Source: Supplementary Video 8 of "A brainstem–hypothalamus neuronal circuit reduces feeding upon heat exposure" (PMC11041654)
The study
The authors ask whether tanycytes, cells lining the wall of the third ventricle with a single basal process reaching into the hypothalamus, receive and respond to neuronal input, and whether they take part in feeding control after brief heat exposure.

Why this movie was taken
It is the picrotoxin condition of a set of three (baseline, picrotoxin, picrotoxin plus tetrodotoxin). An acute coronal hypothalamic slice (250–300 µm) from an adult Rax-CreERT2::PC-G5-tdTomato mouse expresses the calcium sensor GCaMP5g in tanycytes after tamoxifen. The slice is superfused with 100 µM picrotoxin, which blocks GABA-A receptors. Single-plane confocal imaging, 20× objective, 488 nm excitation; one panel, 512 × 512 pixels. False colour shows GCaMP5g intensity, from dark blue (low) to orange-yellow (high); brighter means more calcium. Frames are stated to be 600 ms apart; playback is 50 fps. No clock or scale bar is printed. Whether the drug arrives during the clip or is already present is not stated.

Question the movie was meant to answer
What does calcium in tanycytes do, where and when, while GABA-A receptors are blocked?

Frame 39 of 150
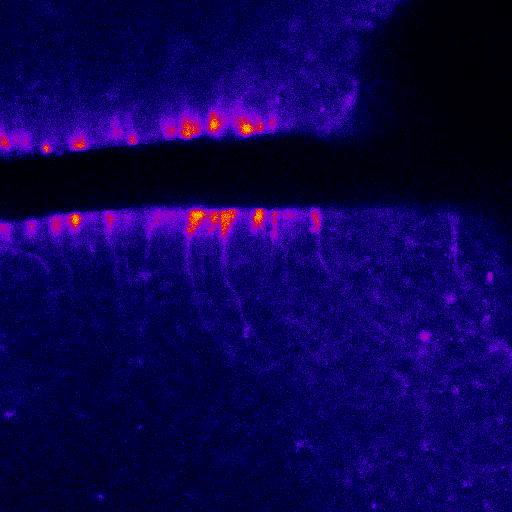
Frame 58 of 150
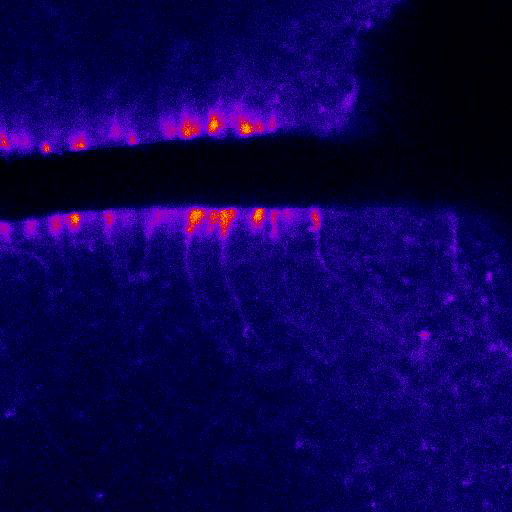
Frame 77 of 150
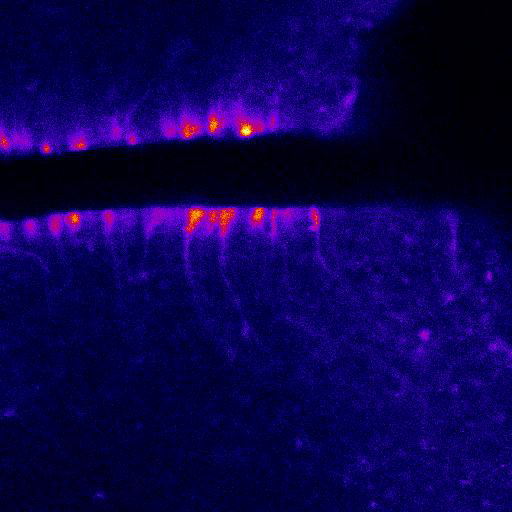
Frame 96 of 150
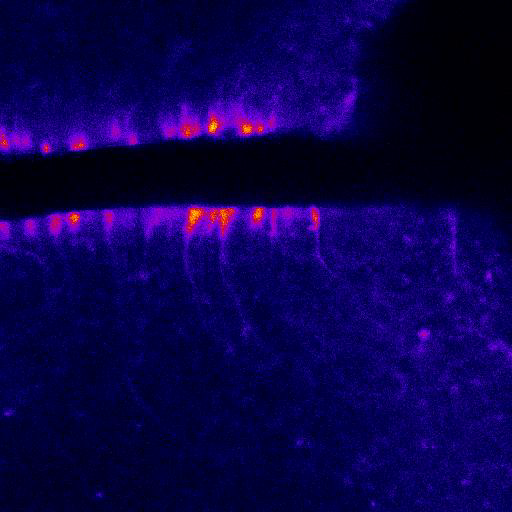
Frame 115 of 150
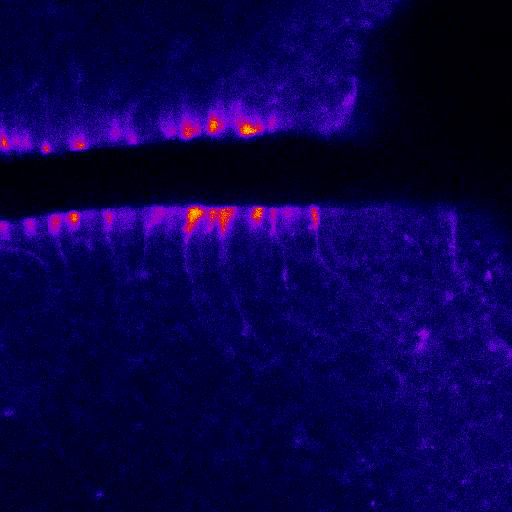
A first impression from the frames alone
Two widely separated fine compartments repeatedly light up within about a second of each other. The notes place a process event near 29 s while the far point is raised at 28-30 s, and a process event near 41 s next to a point event near 40 s. Frame 103 (about 61 s) shows the process streak and the far point bright in the same image, and frame 69 shows both modestly raised. Almost the whole field separates them, and the somata between show no travelling rise. Inference: both may sample a common network burst released by GABA-A block, which would be a sparse readout of population activity without tanycyte-to-tanycyte spread. Against this, the point also fires near 49 s with no noted process event, and both sites are frequently active, so chance coincidence is possible.

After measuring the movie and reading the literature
Two distant spots flash together, chance not excluded
In one movie, 5 of 7 flashes in one tanycyte fibre came within about a second of a flash in a small spot far across the slice, but both flash so often that chance cannot be excluded.

What could not be settled comes first. No neuronal signal was recorded, and the files for baseline and for picrotoxin plus tetrodotoxin are pixel-identical as delivered. Whether a shared neuronal burst causes the coincidence is therefore untested, and this is one pair in one movie.

What is seen: a basal process at one end of the lower ventricular wall and a small labelled point beyond the other end both show real calcium events, compact and absent from a control region. Of seven process events, three share a frame with a point event (49, 69, 103) and five fall within two frames. Two strong ones (129-131, 146-147) do not, and large point events at 24-26 and 136 have no partner. The first reader's supposed exception near 49 s has a weak process event one frame later.

Is that more than chance? The tests disagree. With the whole process as one region, p=0.04 in the same frame but 0.21 and 0.37 with one or two frames of tolerance. With the process cut into finer regions, p=0.033-0.067 at two frames and 0.007-0.27 at one, depending on threshold. These are several looks at few events, on a pair picked because it overlapped. Among 90 distant pairs it ranks second, and 2.2% reach p<0.05, as chance predicts. Synchrony across 15 sites exceeds whole-movie shuffles (p=0.017) but not local ones (p=0.51), so slowly rising activity suffices for the population. Bursts recruiting 30-40% of sites would have been detected; those recruiting 20% or less often would not.

Chance remains the leading reading, at about 55%; sparse shared drive is about 30%. Local control is plausible for two of five strong process events, which follow calcium in the apparent parent cell, although that order is not significant (3 of 4 soma events, p=0.08) and the three same-frame overlaps show no soma rise. Cell-to-cell spread is unlikely: evoked tanycyte waves travel at 1-2 micrometres per second (PMC7322081).

In the one distinct companion clip the point fires once and the process never. That clip is also dimmer, so its lower event rate (0.13 versus 0.65 per frame) is partly a matter of detection.

The paper reports more transients in picrotoxin and their loss in tetrodotoxin. Its Extended Data Fig. 7c appears to plot the point's trace, without timing analysis. New would be only the timing relation, and it is unproven. Longer recordings with a field potential would decide.

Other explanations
1. Shared network drive reaching a few compartments: about 30%. For: a check overlaps; neuronal spikes drive tanycyte Ca2+ (paper); 4-5 of 15 sites active near frames 68-69 and at 103 versus mean 1.5. Against: only 1-2 of 15 at 49-50 and 82-83; no excess over local shifts. Bursts recruiting 40% or 30% of sites would be detected (30 of 30 and 87% of simulations), 20% only 47%, 10% only 20%, so sparse bursts are not excluded. Missing: neuronal recording, and a usable baseline clip.
2. Slowly rising excitability without timed bursts: about 10%. For: population excess vanishes against local shifts. Against: pair overlap survives some of the local-shift tests (biased null).
3. Spread between the sites: about 2%. Published tanycyte waves move at 1.2 um/s between cells and 2.4 um/s along a process (PMC7322081); no travelling rise seen by eye, not measured along the wall.
4. Motion, laser or display artefact: about 3%. Against: silent control box, compact events, smooth drift.

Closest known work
Nearest: PMC11041654 (opened), the same movie: more transients in PTX, blocked by TTX, and probably the point's own trace. Left as new: only the unproven timing relation between one process and one point.
PMC7322081 (opened): tanycyte Ca2+ waves evoked locally travel to neighbours and along a process; same compartments, but evoked, slow and contiguous.
PMC6275304 (opened, passages): Cx43-coupled tanycyte network; no paired-site timing in passages read.
PMC8216559 (opened, passages): local process Ca2+ events in astrocytes are far more frequent than somatic ones; same kind of local event, different glia.
PMC6476911 (opened; no match for the words searched).
PMC3893197 and PMC7818493: abstract openings only.

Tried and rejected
Drift or display artefact: rejected. Whole-frame robust z: unusable, residual near zero. First site detection gave over 1,600 false sites and was discarded, redone with a floor and edge mask. Control clip alignment: left and right halves moved differently (about -20 versus -26 px), so an offset search was used. Baseline versus TTX: impossible, identical files. My first reading, that chance alone is clearly sufficient, was weakened by the finer-ROI tests. Folder other3, which I had not opened, shows another slice and was not used. Six literature searches found no report of paired distant tanycyte compartments.

